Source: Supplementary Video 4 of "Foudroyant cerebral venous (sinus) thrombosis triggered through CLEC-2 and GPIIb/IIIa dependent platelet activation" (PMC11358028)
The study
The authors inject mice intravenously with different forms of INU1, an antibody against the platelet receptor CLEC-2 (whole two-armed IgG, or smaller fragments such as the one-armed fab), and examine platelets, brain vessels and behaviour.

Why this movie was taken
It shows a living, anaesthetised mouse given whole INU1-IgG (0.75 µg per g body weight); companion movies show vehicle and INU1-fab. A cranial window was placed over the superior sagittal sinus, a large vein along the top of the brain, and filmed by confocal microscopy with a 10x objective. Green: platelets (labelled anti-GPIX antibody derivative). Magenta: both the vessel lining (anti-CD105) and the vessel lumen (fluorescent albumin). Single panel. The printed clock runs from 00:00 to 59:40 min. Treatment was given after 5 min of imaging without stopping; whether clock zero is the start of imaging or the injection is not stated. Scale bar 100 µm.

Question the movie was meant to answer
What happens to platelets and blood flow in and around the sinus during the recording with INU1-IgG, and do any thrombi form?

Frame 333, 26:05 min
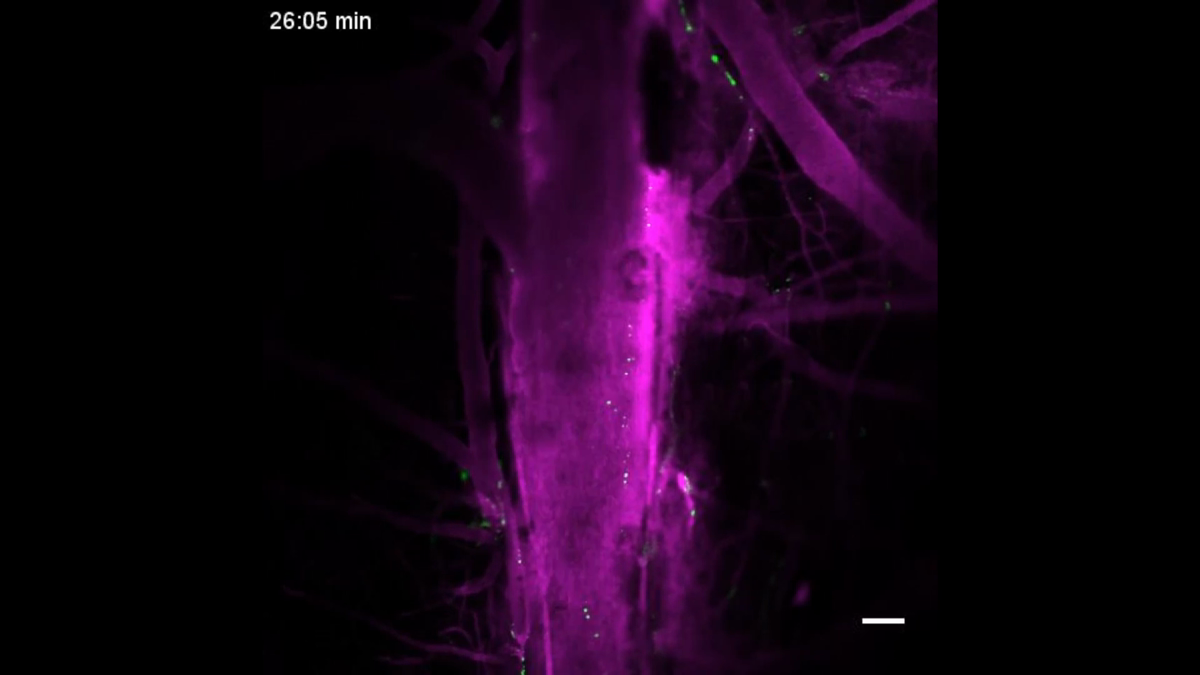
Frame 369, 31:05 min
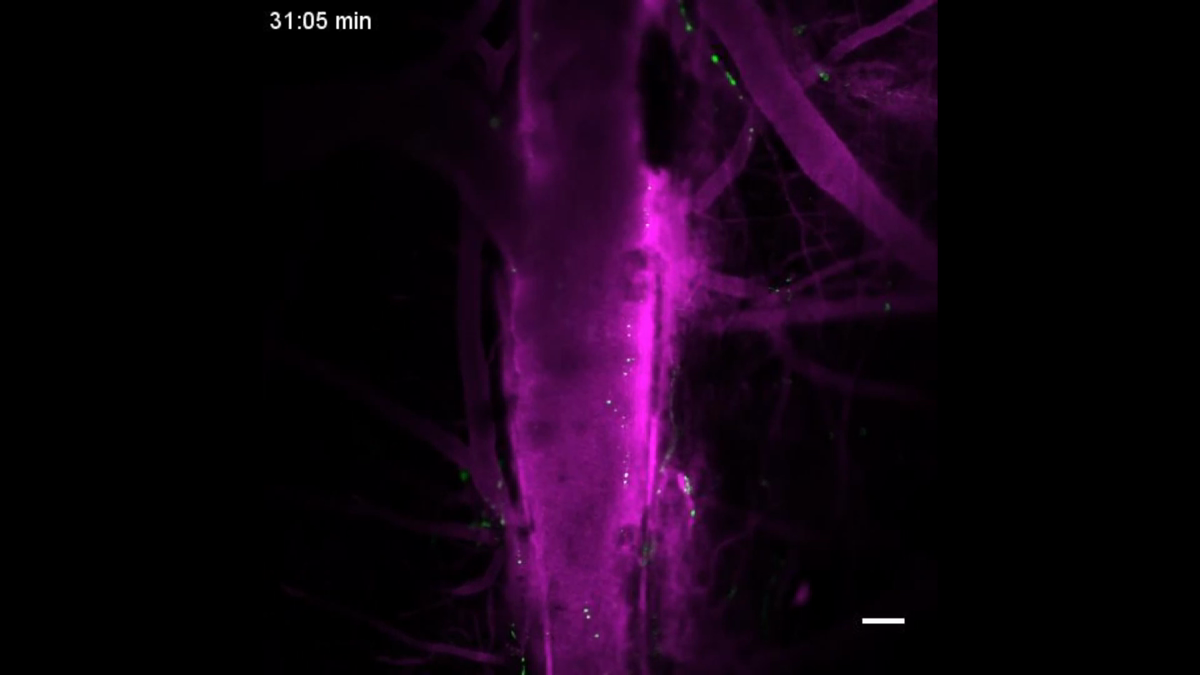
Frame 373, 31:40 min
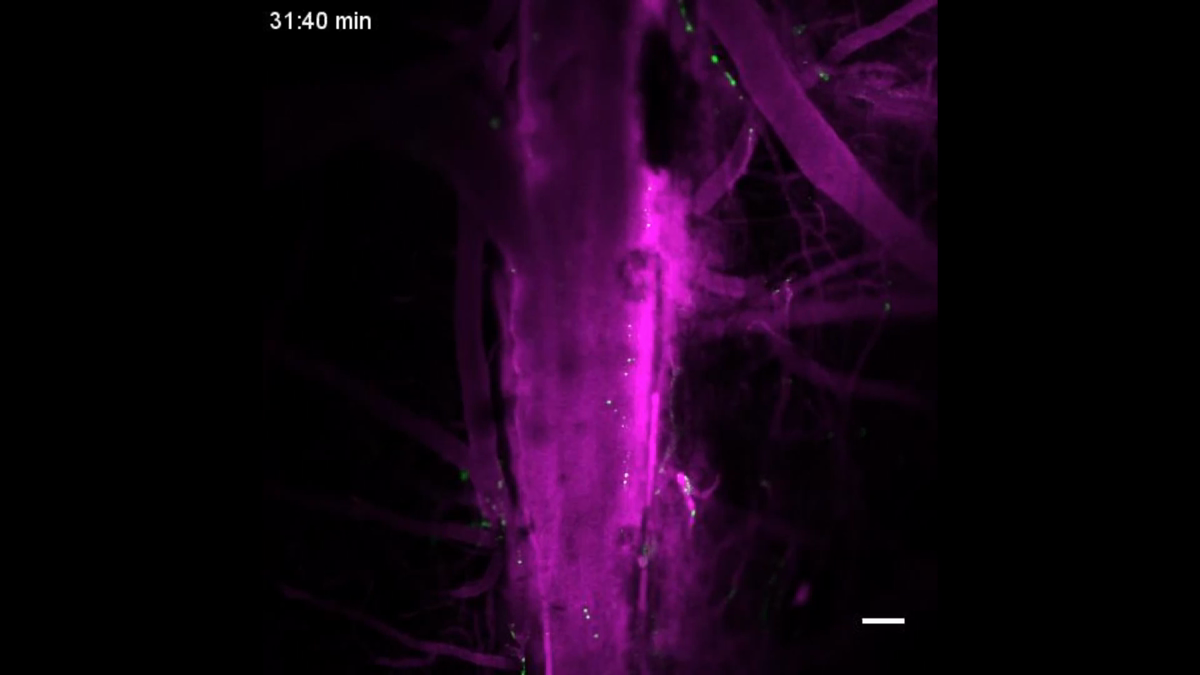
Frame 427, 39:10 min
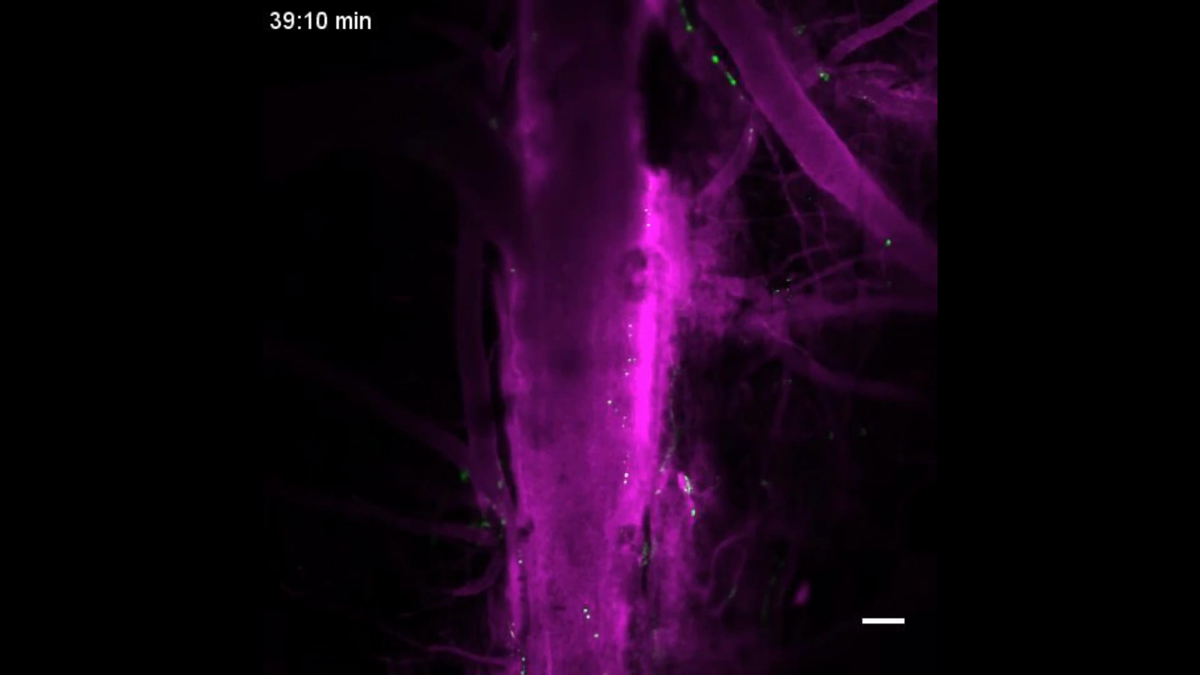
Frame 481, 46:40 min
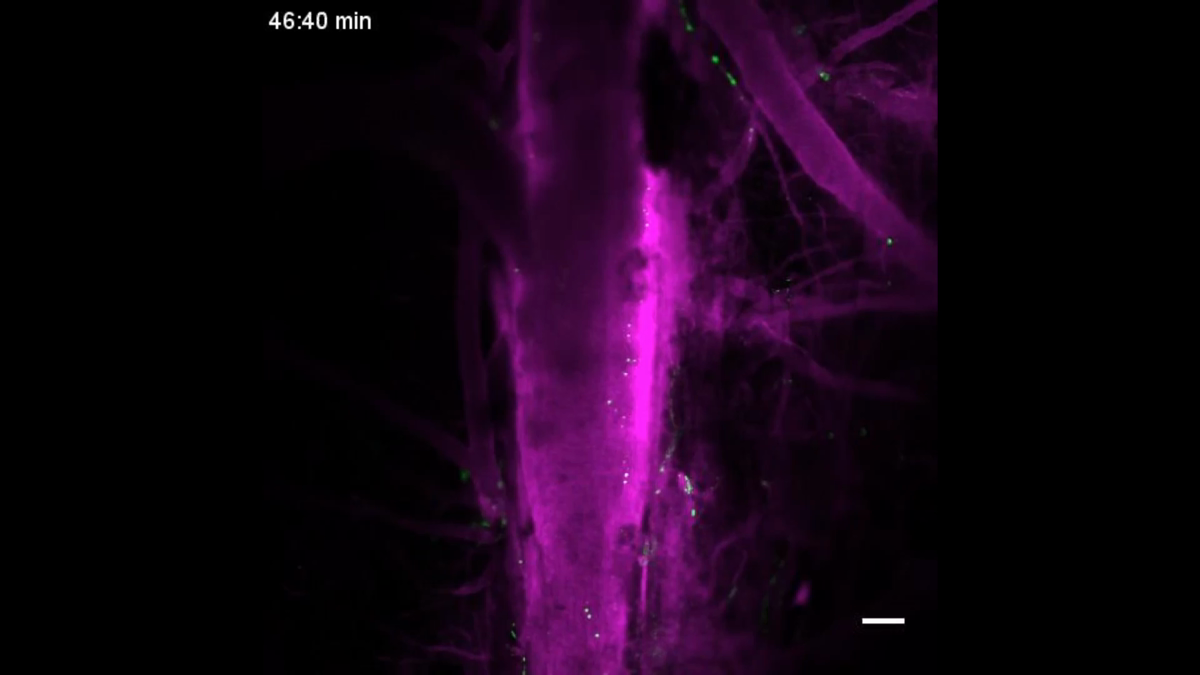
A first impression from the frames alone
A thin wall-parallel channel fills and empties with a sharp-ended column of plasma, after albumin has appeared outside the sinus; it could be a dural lymphatic. Seen: albumin collects beside the wall from about 05:30 and a hazy-edged band spreads. Only later (about 20:40) does a separate narrow channel show albumin. Its column has a sharp tip that lengthens and retreats around 31:20-31:40, empties in steps by 33:10, refills from about 42:55 and extends again by 59:40. The column looks brighter than the sinus lumen, as plasma without red cells would. Established: meningeal lymphatics run along dural sinuses, take up macromolecules from the dura and express podoplanin, the CLEC-2 ligand. Inference: the order (albumin outside the wall, then haze, then intermittent filling of a parallel tube) fits lymphatic uptake of leaked plasma as well as it fits a plugged venule. The notes considered only a blood channel. Focus drift could create part of the appearance.

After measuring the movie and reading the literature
Thin side vessel, probably blood, not lymphatic
In one mouse, a thin tube beside the brain's main vein shows a bright sharp-ended column that comes and goes, partly because the focus shifted, but the column is visible before albumin haze reaches its surroundings and platelets sit in line with it, so it is more likely a small stalled blood vessel than a lymphatic.

Evidence against comes first. In the one tube in the one IgG movie, all 6 abrupt changes of the upper column coincide with whole-field focus or position steps, and so do 17 of 28 in the lower segment. The striking extension at 31:20 is one of these. It should not be read as flow. The still-frame reader was right to worry about focus.

The tube itself is real. It is 12-15 µm wide, runs along the right wall of the sagittal sinus, and shows a bright, sharp-ended column in three episodes. The reader missed the first. The column flashes in frame 159 and persists from 165 to about 188, when tissue just outside is still dark (haze 1, rising to 16 by frame 176). So the stated order, leak and haze first and channel later, is wrong for its immediate surroundings. Its appearance then coincides with a focus step, which dates when it was seen, not when it filled. The patch upstream at the wall was already rising at clock zero, so a leak source cannot be ruled out.

Platelet label lies in line with the tube from the first frame, between the upper and lower segments, with a green/magenta ratio of 0.26-0.41 against 0.09-0.17 in the channel in 7 of 7 frames. This favours a blood vessel over a lymphatic. Some change is not focus: 11 of 28 lower-segment steps are local, including the fills at 291-294 and 444-445, and in one window the upper and lower segments change in opposite directions. A map of jitter showed almost nothing else moving with the column, but its positive control was weak. If the tip is a boundary between contents, its failure to blur over about 200 s excludes dyed against undyed clear fluid (inference). If it is the focal plane cutting a tilted tube, that argument lapses.

I therefore hold a blood vessel at 81%: stalled plasma and packed cells 57%, focus alone 24%. A dural lymphatic is at 7%. Red cells, wall identity and cause are untested.

Neither of 2 other movies showed such a column on sampled frames; a full-frame scan was quiet in vehicle but not channel-specific. The paper reports no flow change with IgG and does not mention the channel. Nearest opened papers concern cortical capillary stalls and lymphatic tracer uptake from the CNS. What remains is a single, modest case.

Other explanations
(a) Blood vessel moving through focus, about 24%. For: 6 of 6 upper and 17 of 28 lower abrupt changes are with field-wide steps; tip follows distant-field components in episode one. Against: 11 of 28 lower changes local; that fit does not transfer to episode three; paired stripe and tip. 
(b) Dural lymphatic taking up leaked albumin, about 7%. For: site is right, and the upstream patch was rising from clock 0. Against: column before local haze; in-line platelet deposit; boundary does not blur (conditional, as stated). No lymphatic marker, so it cannot be excluded. 
(c) Cleft or perivascular space filled by leaked plasma, about 8%. For: adjoining leak, open drilled window. Against: uniform narrow width and in-line platelets. 
About 4% left for unlisted causes.

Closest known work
Nearest opened: PMC10495839 (passages read): brief stalls of small vessels in mouse cortex. Same: intermittent stalling of a small brain-side vessel. Different: parenchymal capillaries, no dural vessel, no plasma column. 
PMC6970982 (passages read): lymphatics beside the sagittal sinus, podoplanin-positive, take up 70 kDa dextran injected into the CNS. Same: site and macromolecule. Different: tracer placed in brain or CSF and seen in stained whole mounts; no moving column. 
PMC11358028 (source, read): same movie, channel not mentioned. 
Abstract only, not opened: PMC12340613 (capillary stalls), PMC12900663 (meningeal lymphatics in sinus thrombosis), PMC7571285 and PMC6941945 (red-cell/plasma separation in channels). 
Left as new: only the description of one such vessel beside the sinus in one IgG-treated mouse.

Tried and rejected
Noise or compression: rejected, three episodes lasting tens of frames. Focus alone: not rejected for the upper column (6 of 6 steps global), weakened for the lower segment (11 of 28 local). Jitter map: weak positive control, so only supportive. Tip tracking before frame 535 was unreliable. Predicting the tip from distant-field components: failed across episodes, but leak and bleaching also drive those components, so it is not a clean test. Bleed-through: measured; does not explain the deposit. Scan of other movies: first attempt ran out of memory, second not channel-specific. Could not be run: red-cell flow, wall markers, z-stack, other mice (IgG n = 4 in the paper, one movie supplied). Bleaching not tested separately.

